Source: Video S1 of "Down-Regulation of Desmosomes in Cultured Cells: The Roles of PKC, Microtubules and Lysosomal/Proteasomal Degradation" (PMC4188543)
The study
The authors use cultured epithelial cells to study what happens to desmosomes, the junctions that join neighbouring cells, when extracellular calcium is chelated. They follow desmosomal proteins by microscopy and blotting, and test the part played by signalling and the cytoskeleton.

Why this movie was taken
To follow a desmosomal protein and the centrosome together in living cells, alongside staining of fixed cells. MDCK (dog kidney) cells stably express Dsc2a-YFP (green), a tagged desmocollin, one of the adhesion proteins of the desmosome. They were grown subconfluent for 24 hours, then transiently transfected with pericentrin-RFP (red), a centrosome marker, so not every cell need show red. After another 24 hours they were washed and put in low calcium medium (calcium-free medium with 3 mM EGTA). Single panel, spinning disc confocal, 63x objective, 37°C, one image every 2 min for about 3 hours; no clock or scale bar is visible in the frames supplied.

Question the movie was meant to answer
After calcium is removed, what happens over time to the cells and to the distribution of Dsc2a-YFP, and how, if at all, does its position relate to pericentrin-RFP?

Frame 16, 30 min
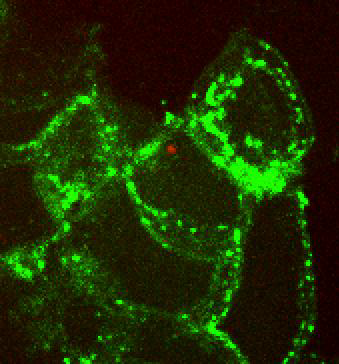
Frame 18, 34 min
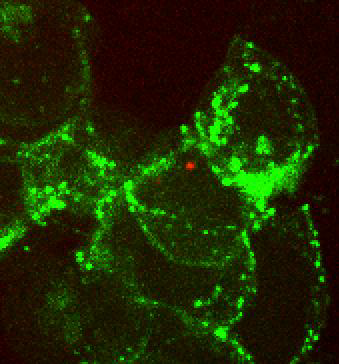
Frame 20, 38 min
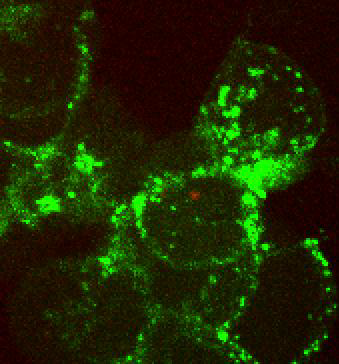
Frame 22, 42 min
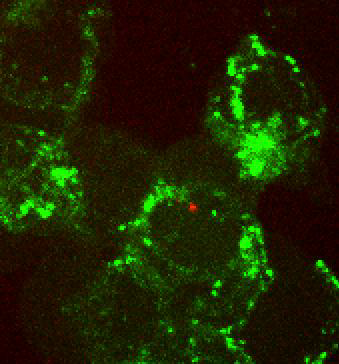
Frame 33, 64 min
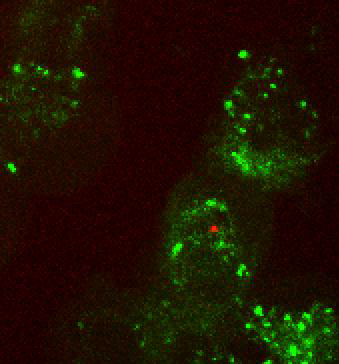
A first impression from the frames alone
Dsc2a closes in as a shrinking ring around a centrosome already inside it, so centrosomal proximity may start as ring contraction rather than vesicle delivery. Seen: from 38 to 64 min the cell's Dsc2a outline becomes a smaller ring of clumps, with a smooth dim Dsc2a-poor dome or rim outside it. The pericentrin focus lies inside the ring throughout, and clumps come near it only as the ring gets small (64 to 70 min). Established: in polarised MDCK cells the centrosome usually sits under the apical surface, and calcium loss makes apical junctional actomyosin contract into central rings in epithelial cells. Inference: a closing surface ring would bring Dsc2a to the centrosome by geometry, with no dynein and no endocytosis needed at first. This two-stage model (surface ring closure, then perhaps uptake) is not settled by the movie.

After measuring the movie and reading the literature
Desmosome ring shrinks unevenly around the centrosome
After calcium is removed, in the one cell where it could be followed, the outline of a junction protein pulls in to a small ring around the centrosome and then opens to one side of it; the authors already report the ring stage, and whether it begins as a contracting surface ring was not testable in this movie.

The tests that would decide the interpretation cannot be run on this movie: it has one plane, one cell with a pericentrin focus, no surface label and no actin or myosin. What follows is therefore a description of 1 cell.

When calcium is removed, this cell draws its desmocollin outline inward. The chord of the Dsc2a contour through the centrosome falls from 109 px at 38 min to 44 px at 64 min, while the cell body stays about 115-120 px wide from 54 min, so a dim rim opens outside the ring. The walls move as continuous bands. Signal loss is heavy but does not move a wall. The second cell I could score opens a rim but does not close steadily, so shrinkage is 1 of 2.

The first reading needs correcting. The upper wall is near the centrosome from the start, 17-37 px from 22 to 70 min, and the right wall does most of the closing. The clumps surround the focus best at 48-66 min; from 68 to 98 min there are empty arcs of 90-225 degrees before clumps surround or touch it again at about 100-108 min. Focus and upper wall both shift by 80-90 px between 22 and 48 min, against about 10 px for the field, but independent tracking lost the wall at 36-46 min and my step correlation is biased. Coupling is therefore suggested, not shown.

A surface ring closing without uptake or motors cannot be tested here. The paper speaks against its strong form: DP rings inside the con-A edge, some trypsin-protected Dsg2 by 30 min, and DP held near the surface by nocodazole or kinesin inhibitors. Yet a trypsin-cut fraction remains at 30 and 60 min, and in PMC1444913 nocodazole also stops F-actin ring formation, so that drug does not separate transport from contraction. Figure 5B also shows Dsc2a at the outer edge of fixed cells, unlike the bare rim here.

The basic finding is already reported: the authors describe the ring by 45 min and co-localisation by 100 min, show stills and count the stages in fixed cells. Only the off-centre course in one cell is left. My best account, about 0.5, is inward gathering of a connected ring with uptake already under way; transport, tilting and pure surface closure follow. Surface accessibility at 40-60 min with z-stacks, and myosin and microtubule inhibition with F-actin monitored, would decide it.

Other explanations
Shares are of the main cause of the 38-64 min closure; the best account holds 0.5. 
1. Internalised half desmosomes carried on microtubules (source paper), 0.25. For: nocodazole, AMP-PNP and ATA leave DP beneath the surface, KIFC3 overlaps rings. Against it being decisive: in PMC1444913 nocodazole also prevents F-actin ring formation and kinesin inhibition affects its contraction. 
2. Rounding, tilting or a shifting optical plane, 0.15. For: one plane, rounding cells, focus shift of about 90 px not shared by the field, lower wall fading. Against: width at the same plane stays about 115-120 px from 54 min while the chord goes on falling. Not testable without z. 
3. Pure surface-ring closure with no uptake or microtubules at first (first reader), 0.08. For: walls start at the cell border; some Dsg2 still trypsin-accessible. Against: checks. 
4. Bleaching, 0.02: signal does fall but bright walls change position.

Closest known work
PMC4188543 (source, opened): same movie and same ring-then-co-localisation finding; explains it by transport after internalisation. 
PMC1444913 (opened, passages): nearest other paper. Calcium depletion moves AJ/TJ proteins to central subapical rings (several lines including MDCK); contractile F-actin rings around dense microtubule plaques in SK-CO-15; nocodazole blocks both. Differs: fixed cells, no desmosomal ring, no centrosome marker. It cites Ivanov 2004 on myosin II, not opened. 
PMC2685374 and PMC9577410: search openings only, related mechanisms. 
Left as new: only the off-centre course in one cell.

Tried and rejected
Frame-by-frame correlation of focus and upper wall (0.66) is biased by the search window; focus against upper free edge gave 0.04 with noisy edge finding. Independent wall tracking failed at 36-46 min. Nearest-bright-pixel distance: threshold noise, 4-15 px almost everywhere. Dome edge width as a test of one focal plane: 2-14.5 px, undecided. Outer edges before 48 min unreliable where neighbours overlap. Second cell as a case of closure failed. Searches for desmosomal proteins in calcium-depletion contractile rings found only the papers listed.

